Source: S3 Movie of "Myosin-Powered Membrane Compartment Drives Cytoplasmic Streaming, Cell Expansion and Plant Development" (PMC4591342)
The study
The authors transiently express proteins in Nicotiana benthamiana leaf epidermal cells by Agrobacterium infiltration, track organelles, vesicles and tracer particles by confocal microscopy 2 days later, and test the roles of myosins XI and their membrane-anchored MyoB receptors in intracellular movement.

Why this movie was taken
Red is mCherry-μNS, a fragment of a mammalian reovirus protein that forms cytosolic inclusion bodies of various sizes, used as a foreign tracer. Four panels, left to right, differ in the co-expressed protein: A, GUS (control); B, myosin XI-K globular tail domain (cargo-binding); C, MyoB1 DUF593; D, MyoB2 DUF593 (myosin-binding domains). B to D are meant to interfere with myosin-receptor binding. Coloured lines are probably manual particle tracks (MTrackJ was used; the caption does not explain them). Each panel is 41.5 x 41.5 µm; 20 frames at 0.56 s, about 11 s. The file repeats frames; no clock is printed. Scale bar length not stated.

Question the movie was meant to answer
How do the tracer bodies move in each of the four conditions, and does their movement differ between them?

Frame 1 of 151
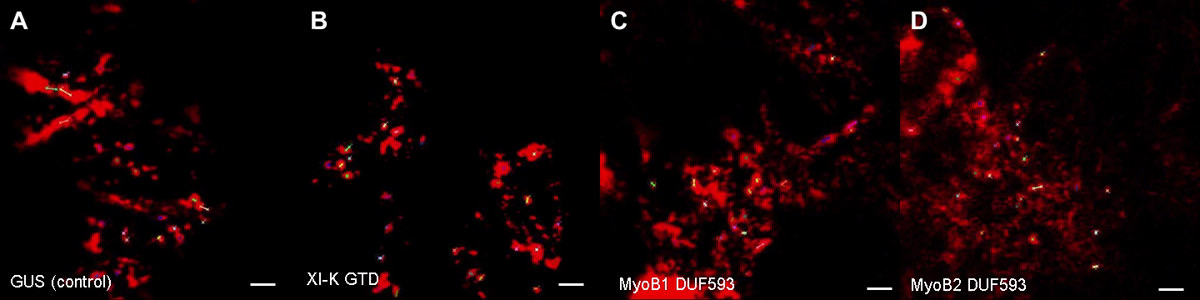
These are leaf epidermal cells, where a large vacuole confines the cytoplasm to a thin cortical layer and to strands. From other work, myosins XI walk along actin bundles in these strands, with their globular tails gripping MyoB receptors on vesicle membranes through the DUF593 domain, and the moving cargo is thought to drag the surrounding cytosol along. The mCherry-μNS bodies are viral protein aggregates with no known plant receptor, so they should report that bulk flow, although some incidental attachment to membranes or motors can't be excluded. Excess free tail or DUF593 domain should occupy the binding partners and uncouple motor from cargo; if cargo hauling drives streaming, the tracers should slow too.

In the GUS control, μNS bodies pack into elongated, converging files, probably cytoplasmic strands, while others lie scattered outside them. The track segments in those files are already longer than most elsewhere, hinting at directed transport, but one frame can't establish motion. With XI-K GTD, bodies sit in clumps and narrow lanes; with either DUF593 domain, many small bodies crowd the cytoplasm and most tracks are mere points. Such differences in arrangement could equally reflect expression level, body size or focal plane.

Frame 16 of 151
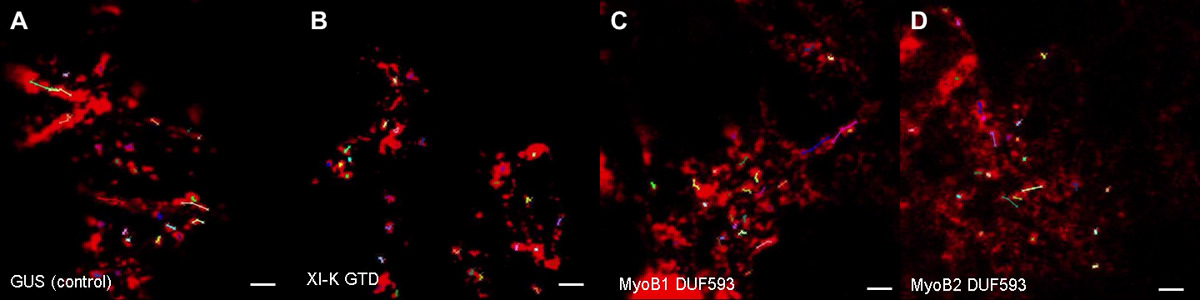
In the GUS control, cytoplasm is streaming along the strands while neighbouring regions stay almost still. About two recording intervals have passed (roughly 1 s). In the upper strand, two tracks lengthen outward from the junction, one advancing about 1.3 µm per interval, near 2 µm/s if each segment is one interval. Another lengthens along the thin lower strand, but one in the adjoining thick strand doubles back and bodies between the strands barely shift. Such channelling fits flow driven along actin bundles, though the movie shows neither actin nor motors.

With XI-K GTD, tracks remain short and crooked, mostly jitter in place, as expected if tail excess starves cargo of motors. The DUF593 cells are less uniform. With MyoB1 DUF593, two bodies file along one strand toward the crowded cytoplasm, one covering just over 2 µm in a single interval (near 4 µm/s), as fast as anything in the control so far. With MyoB2 DUF593, two bodies each hop about 2 µm among near-stationary ones. Residual transport probably reflects incomplete inhibition, and a second is too short to rank the conditions.

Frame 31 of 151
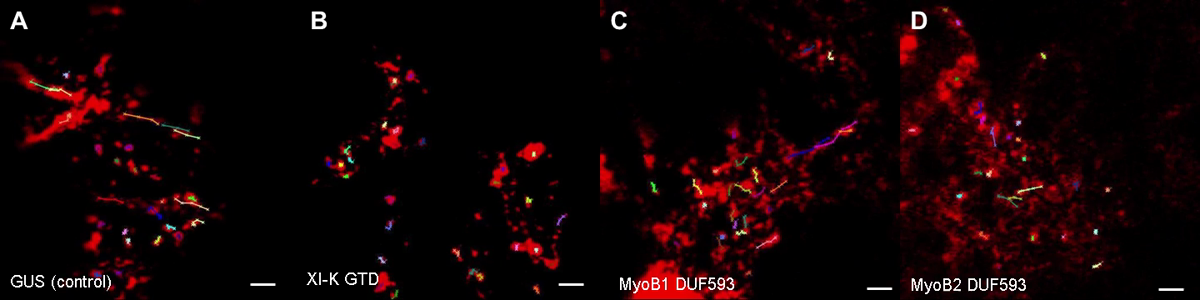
In the GUS control, streaming now shows best in a faint file of cytoplasm on the far side of the junction. Three μNS bodies travel along it one behind another, all toward the junction, while scattered bodies just below stay nearly in place. The leading track gains about 3.7 µm over two recording intervals, roughly 3 µm/s. Such straight, same-direction movement of bodies lacking a known plant receptor fits a shared stream along aligned actin better than diffusion, though chance hitchhiking on motile membranes remains possible. Beside the lower strand, one body shifts about 1.5 µm toward the lane and stops short of it. The upper-strand tracks have stopped lengthening, and the large aggregate at that strand's outer end loses about half its signal while scattered bodies lose little. The strand probably carried it outward, out of focus or out of the field.

With XI-K GTD, bodies still mostly jitter locally, so almost no directed flow reaches them. With MyoB1 DUF593, both bodies keep moving inward along the active strand at roughly 1.5 to 2.5 µm/s, and a third steps in behind them. With MyoB2 DUF593, only a few tracks extend. Transport there is probably weakened, not abolished.

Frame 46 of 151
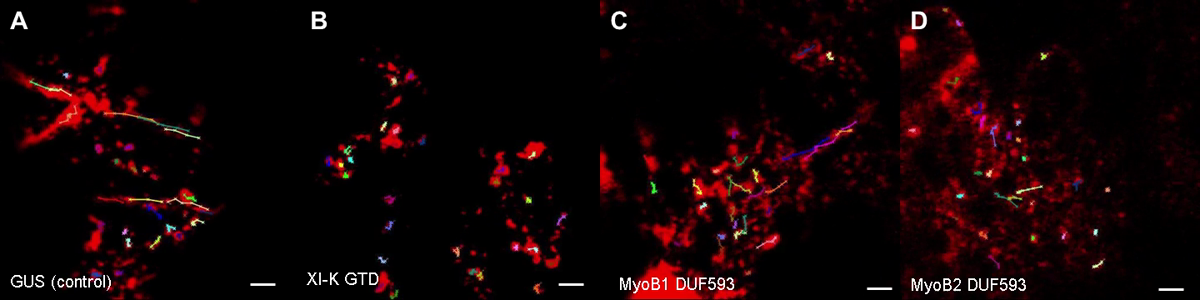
In the GUS control, streaming reuses the same paths, and the lower lane, already carrying bodies in the first second, now carries a faster one. In the file beyond the junction, the middle μNS body advances onto the path its leader has already traced, so the route itself is persistent, probably set by an actin bundle. The leader slows to a little over 2 µm/s as it nears the crowded junction, and the hindmost body pauses, then takes one step. A perfectly uniform stream would carry all three alike, so local crowding, intermittent pulling or depth within the strand probably matters. In the lower lane, about 11 µm away, a body runs parallel and in the same direction at roughly 4 µm/s, the fastest control run so far, while bodies between the lanes only jitter.

With XI-K GTD, motion remains confined. With MyoB1 DUF593, the second body in the active strand first gains little, then steps about 1.7 µm (3 µm/s), so drive there is intermittent. With MyoB2 DUF593, one body advances about 2 µm in two steps among near-stationary neighbours, so movement there remains sporadic.

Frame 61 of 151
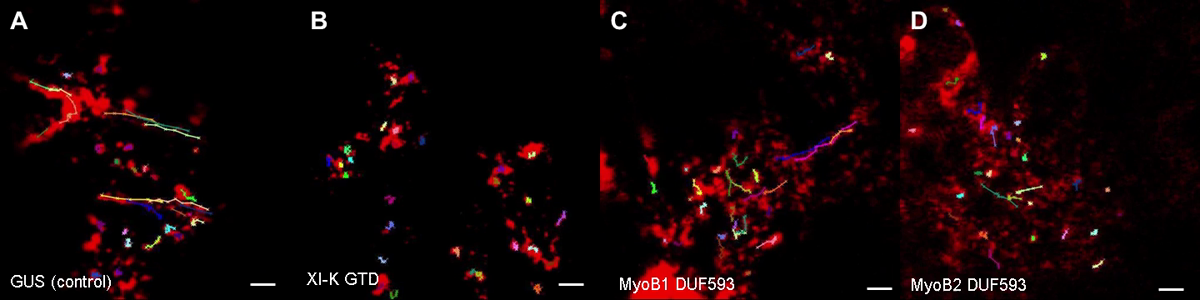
In the GUS control, a μNS body that had waited beside the lower strand is swept into the stream. Having shifted toward the lane earlier and then stalled, it drifts only slightly, then covers about 2 µm in one recording interval (roughly 4 µm/s), in the direction of flow. In that lane, one body accelerates along the route traced earlier by its leader, from about 3 to nearly 4 µm/s, while another follows at about 2 µm/s. Abrupt recruitment fits entrainment by moving cytosol, though attachment to a motile membrane could look similar. Toward the junction, the hindmost body resumes and the middle one advances, veers off its leader's path and pauses. The body that had doubled back now rounds the bend between the thick strands, and another starts up the thick strand behind it at about 3 µm/s. Bodies between the lanes still barely move.

With XI-K GTD, motion remains local. With MyoB1 DUF593, three bodies in the active strand each edge inward by only 1 to 1.5 µm over about 1 s, so that route has slowed without stopping. With MyoB2 DUF593, one body hops about 2 µm, then nearly stops.

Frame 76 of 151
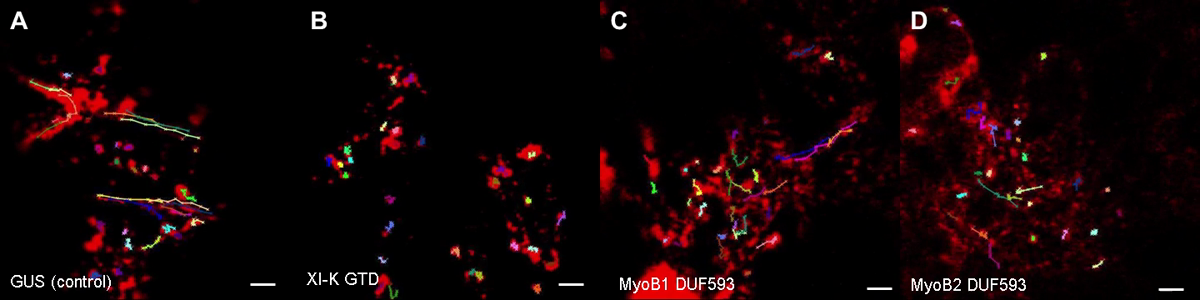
In the GUS control, streaming cytosol fully captures the μNS body that entered beside the lower strand. It runs about 2.5 µm in one recording interval (over 4 µm/s), merges onto the leader's path, then almost stops. The leader ahead, near 4 µm/s before, now barely advances, while another body joins behind at roughly 2.5 µm/s. This stop-and-go traffic on a shared route suggests locally intermittent drive, or congestion where the lane ends, although bodies may also be leaving the focal plane.

Beyond the junction, the hindmost body keeps moving, slowing from about 3 to 2.5 µm/s as it nears the others. The body that rounded the bend now turns into the upper strand, heading outward, and a second body moves up the thick strand toward the same bend. At least part of the stream therefore runs from thick strand to upper strand without entering the far lanes. Bodies between lanes still jitter.

With XI-K GTD, bodies remain confined. With MyoB1 DUF593, the active strand gains little, so its transport is episodic. With MyoB2 DUF593, a formerly jittering body hops a little over 1 µm, so occasional directed pulls persist.

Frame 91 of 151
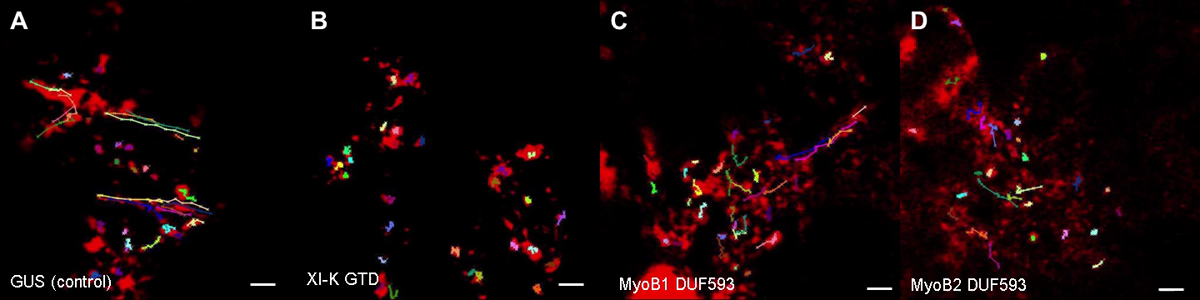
In the GUS control, streaming still feeds μNS bodies into the junction from both sides. Beyond it, the hindmost body speeds up again, covering just over 2 µm in about one recording interval (near 4 µm/s), so it was not simply braked by the crowd. Its track then ends almost exactly where the leader's did nearly 3 s earlier, at the junction's edge, whereas the middle body had veered off before reaching that point. The shared endpoint suggests the lane meets an obstacle or turns out of the focal plane there. A new track starts behind them in the same direction. In the thick strand, another body steps about 1.3 µm per interval (a little over 2 µm/s) toward the bend. Bodies between lanes still only jitter.

With MyoB1 DUF593, another body enters the active strand's outer end and runs inward about 2 µm in one interval, so this route can still reach near-control speed, probably because inhibition is incomplete. With XI-K GTD, confinement persists. With MyoB2 DUF593, no new hop appears, so its transport remains intermittent.

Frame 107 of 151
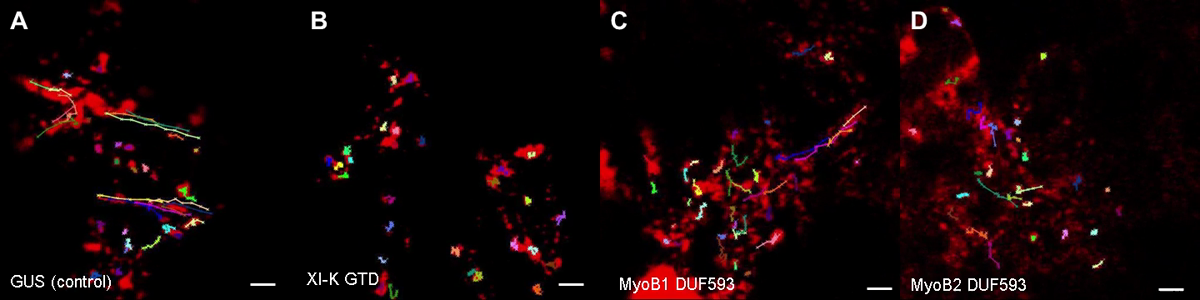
In the GUS control, streaming along the lower strand revives rather than having ended where bodies stalled. A trailing μNS body covers only about 1 µm, then roughly 2 µm in the next step (between 3 and 4 µm/s), merging onto the path its predecessors traced. Reuse of one route by successive bodies, each with its own pauses, points to a lasting track, probably an actin bundle, with uneven drive along it. In the upper lane, the newest body creeps under 1 µm toward the junction and then stops gaining. In the thick strand, the body nearing the bend turns and slows, while aggregates in the junction shift and regroup. Bodies between lanes still only jitter.

With MyoB1 DUF593, the latest body continues inward along the active strand but slows, taking steps of about 1 and then 0.8 µm (under 2 µm/s), so its fast entry was not sustained. With XI-K GTD and MyoB2 DUF593, almost nothing is displaced, consistent with weak net flow.

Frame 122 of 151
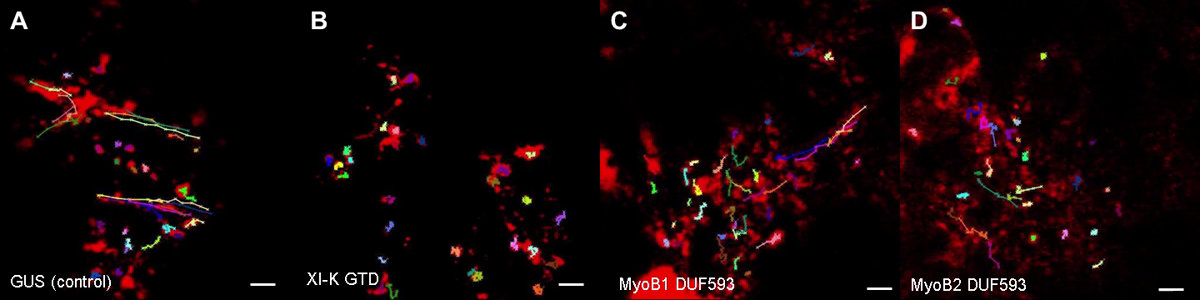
In the GUS control, visible cytoplasmic motion has shifted from long runs to reshuffling at the strand junction. Over about two recording intervals (roughly 1 s), the packed μNS aggregates change outline and a gap opens between the central mass and the cluster at the mouth of the upper lane. The thick strand meanwhile loses about half its remaining signal, while stationary bodies hold theirs, so its contents have probably moved on or left focus. A body from it turns and moves about 1 µm into the junction. In the lower lane, the last runner gains about 1 µm and stops, and the upper lane gains nothing. Because finished tracks stay drawn, their length records past transport, and a static track doesn't prove the flow has stopped.

Bodies between the lanes still only jitter. With XI-K GTD, displacement remains minimal. With MyoB1 DUF593, the latest body creeps on at under 2 µm/s. With MyoB2 DUF593, a body that had hopped before hops nearly 2 µm again (over 3 µm/s), ending beside another body's earlier track, so directed pulls persist there too, perhaps along a shared route. This lull can't rank the treatments, since the control is briefly quiet too.

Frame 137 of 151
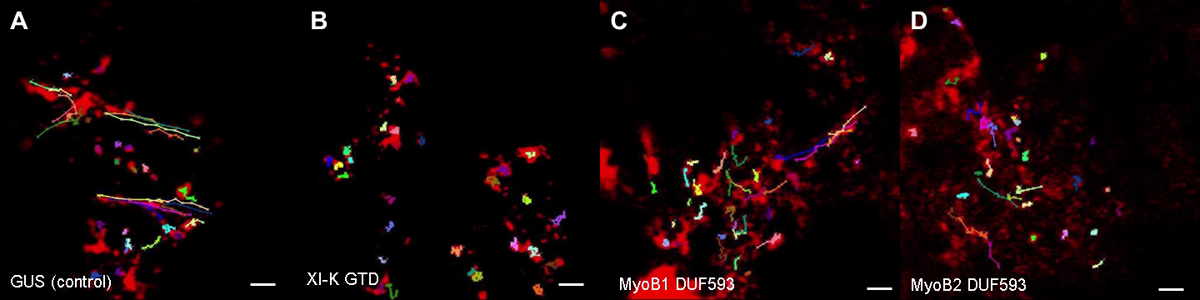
In the GUS control, streaming toward the junction resumes after the lull. The newest μNS body in the upper lane, which had stopped gaining, now covers about 1.5 µm and then about 1.2 µm in successive recording intervals (roughly 2 to 3 µm/s), first toward its predecessors' route and then off to one side of it. Its stall was therefore a pause, as expected if drive along a lasting actin track is intermittent. The body from the opposite arm moves another 1 µm into the junction, which supports streams meeting or turning there. The junction and the inner part of the upper strand both lose about a quarter of their signal, and the thick strand is almost empty, so material is leaving this crossing or sinking out of focus. Bodies between the lanes still only jitter, and the lower lane gains nothing.

With XI-K GTD, motion stays confined. With MyoB1 DUF593, the latest body edges about 1 µm further along the active strand, and the large mass near the cell's lower edge keeps its size. With MyoB2 DUF593, the curved band of cytoplasm keeps its brightness but alters its outline, so some slow rearrangement or drift through focus occurs where no body is tracked.

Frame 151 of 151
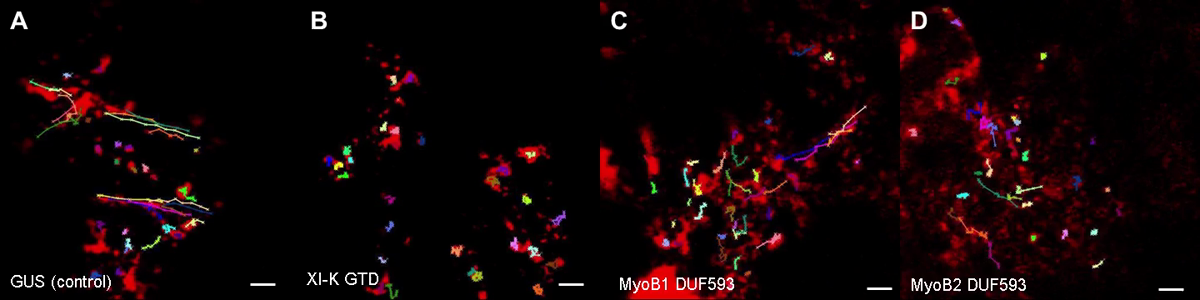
No new movement by the cytoplasm or its μNS bodies is visible here in any of the four cells. Even the usual jitter is absent, so this is most likely the last recorded image being repeated, not streaming coming to a stop.

The accumulated tracks now sum up the recording. In the GUS control, bodies followed shared, nearly straight routes up to about 15 µm long, with single runs up to about 13 µm, while most neighbours off the lanes only jittered. With XI-K GTD, every track stays within about 3 µm. With MyoB1 DUF593, several bodies in turn built one route of about 14 µm, the longest single run reaching roughly 8 µm, amid short, wandering paths; with MyoB2 DUF593, the longest excursion reaches roughly 7 µm. Directed transport thus appears nearly lost with the tail and reduced but patchy with either DUF593 domain.

Because μNS has no known plant receptor, this fits myosin-hauled membranes dragging cytosol along. In other work that model is disputed, with direct recruitment of myosin to organelles as the alternative (PMC8514473) and actin bundling as another route for indirect effects (PMC13680970). One cell per condition, manual tracking and unknown expression levels prevent a firm ranking, and altered actin remains possible.

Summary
In leaf epidermal cells, myosins XI are known to haul membrane cargo along actin bundles, and moving cargo is thought to drag cytosol with it. The μNS bodies, which have no known plant receptor, probably report that flow. In the GUS control, streaming was confined to a few strands. From the first second, bodies ran along shared, nearly straight routes at about 2 to 4 µm/s, while bodies between lanes jittered. One body shifted toward the lower lane at about 1.7 s, stalled, and was swept in at 4.5 to 5 s. Another moved up the thick strand, rounded the bend and entered the upper strand by about 5 s. Runs were interrupted by pauses. By about 9 s, both long lanes were quiet while aggregates regrouped at the junction and the thick strand had nearly emptied, or left focus; inward transport resumed by about 10 s. With XI-K GTD, bodies stayed within about 3 µm throughout. With MyoB1 DUF593, most wandered locally, but one strand carried intermittent runs, near control speed in the first second and again near 7 s, and slower in between. With MyoB2 DUF593, bodies mostly jittered, with sporadic hops of about 1 to 2 µm, the last near 8.4 s. The final stillness in all four cells is probably a repeated image.

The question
The movie answers partly. Movement differs visibly: control bodies make long, directed runs in lanes (frames 46 and 76), XI-K GTD bodies remain confined (compare frames 46 and 151), and DUF593 cells keep patchy transport, along one strand with MyoB1 and as short excursions with MyoB2 (frames 76 to 122). Frame 151 shows this best, because its tracks accumulate. The contrast between control and XI-K GTD is clear; the order of the two DUF593 domains is not. In the paper's companion movies, the longest tracks of MyoB1 vesicles and Golgi stacks likewise stay short with XI-K GTD and are longer with MyoB1 DUF593 than with MyoB2 DUF593, again in one cell each. Each condition is one cell with selected tracks, many control bodies also jitter, and all speeds rest on the stated panel width. Neither expression levels, actin nor motor-receptor binding is shown, so the mechanism is inferred. In other work the drag model is disputed: some MyoB receptors recruit myosin directly to organelles (PMC8514473), and indirect effects may act through actin bundling (PMC13680970).

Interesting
1. Control bodies only a few µm from fast lanes barely moved. Drag may decay steeply, or those bodies may lie in separate or anchored cortical cytoplasm. The contrast is certain, its cause is not. Imaging μNS with Lifeact-type actin and vacuole-membrane markers in 3D, then mapping speed against distance from bundles, would test this.

2. Successive control bodies reused one route but paused independently, and in each long lane at least two tracks ended at almost the same point. Drive may be intermittent, or aggregates may meet obstacles or leave focus. I am moderately sure the pauses are real, since one stalled body later resumed. Faster volumetric imaging with labelled MyoB vesicles would show whether pauses coincide with gaps in vesicle traffic.

3. One strand under MyoB1 DUF593 kept near-control speeds at times, and several bodies in turn shared its roughly 14 µm route, though no single one travelled more than about 8 µm. Inhibition may be incomplete, or other receptors may serve that strand. Confidence is low from one cell. Tagged DUF593 at graded doses, alone or combined with MyoB2 DUF593, across many cells would separate these.

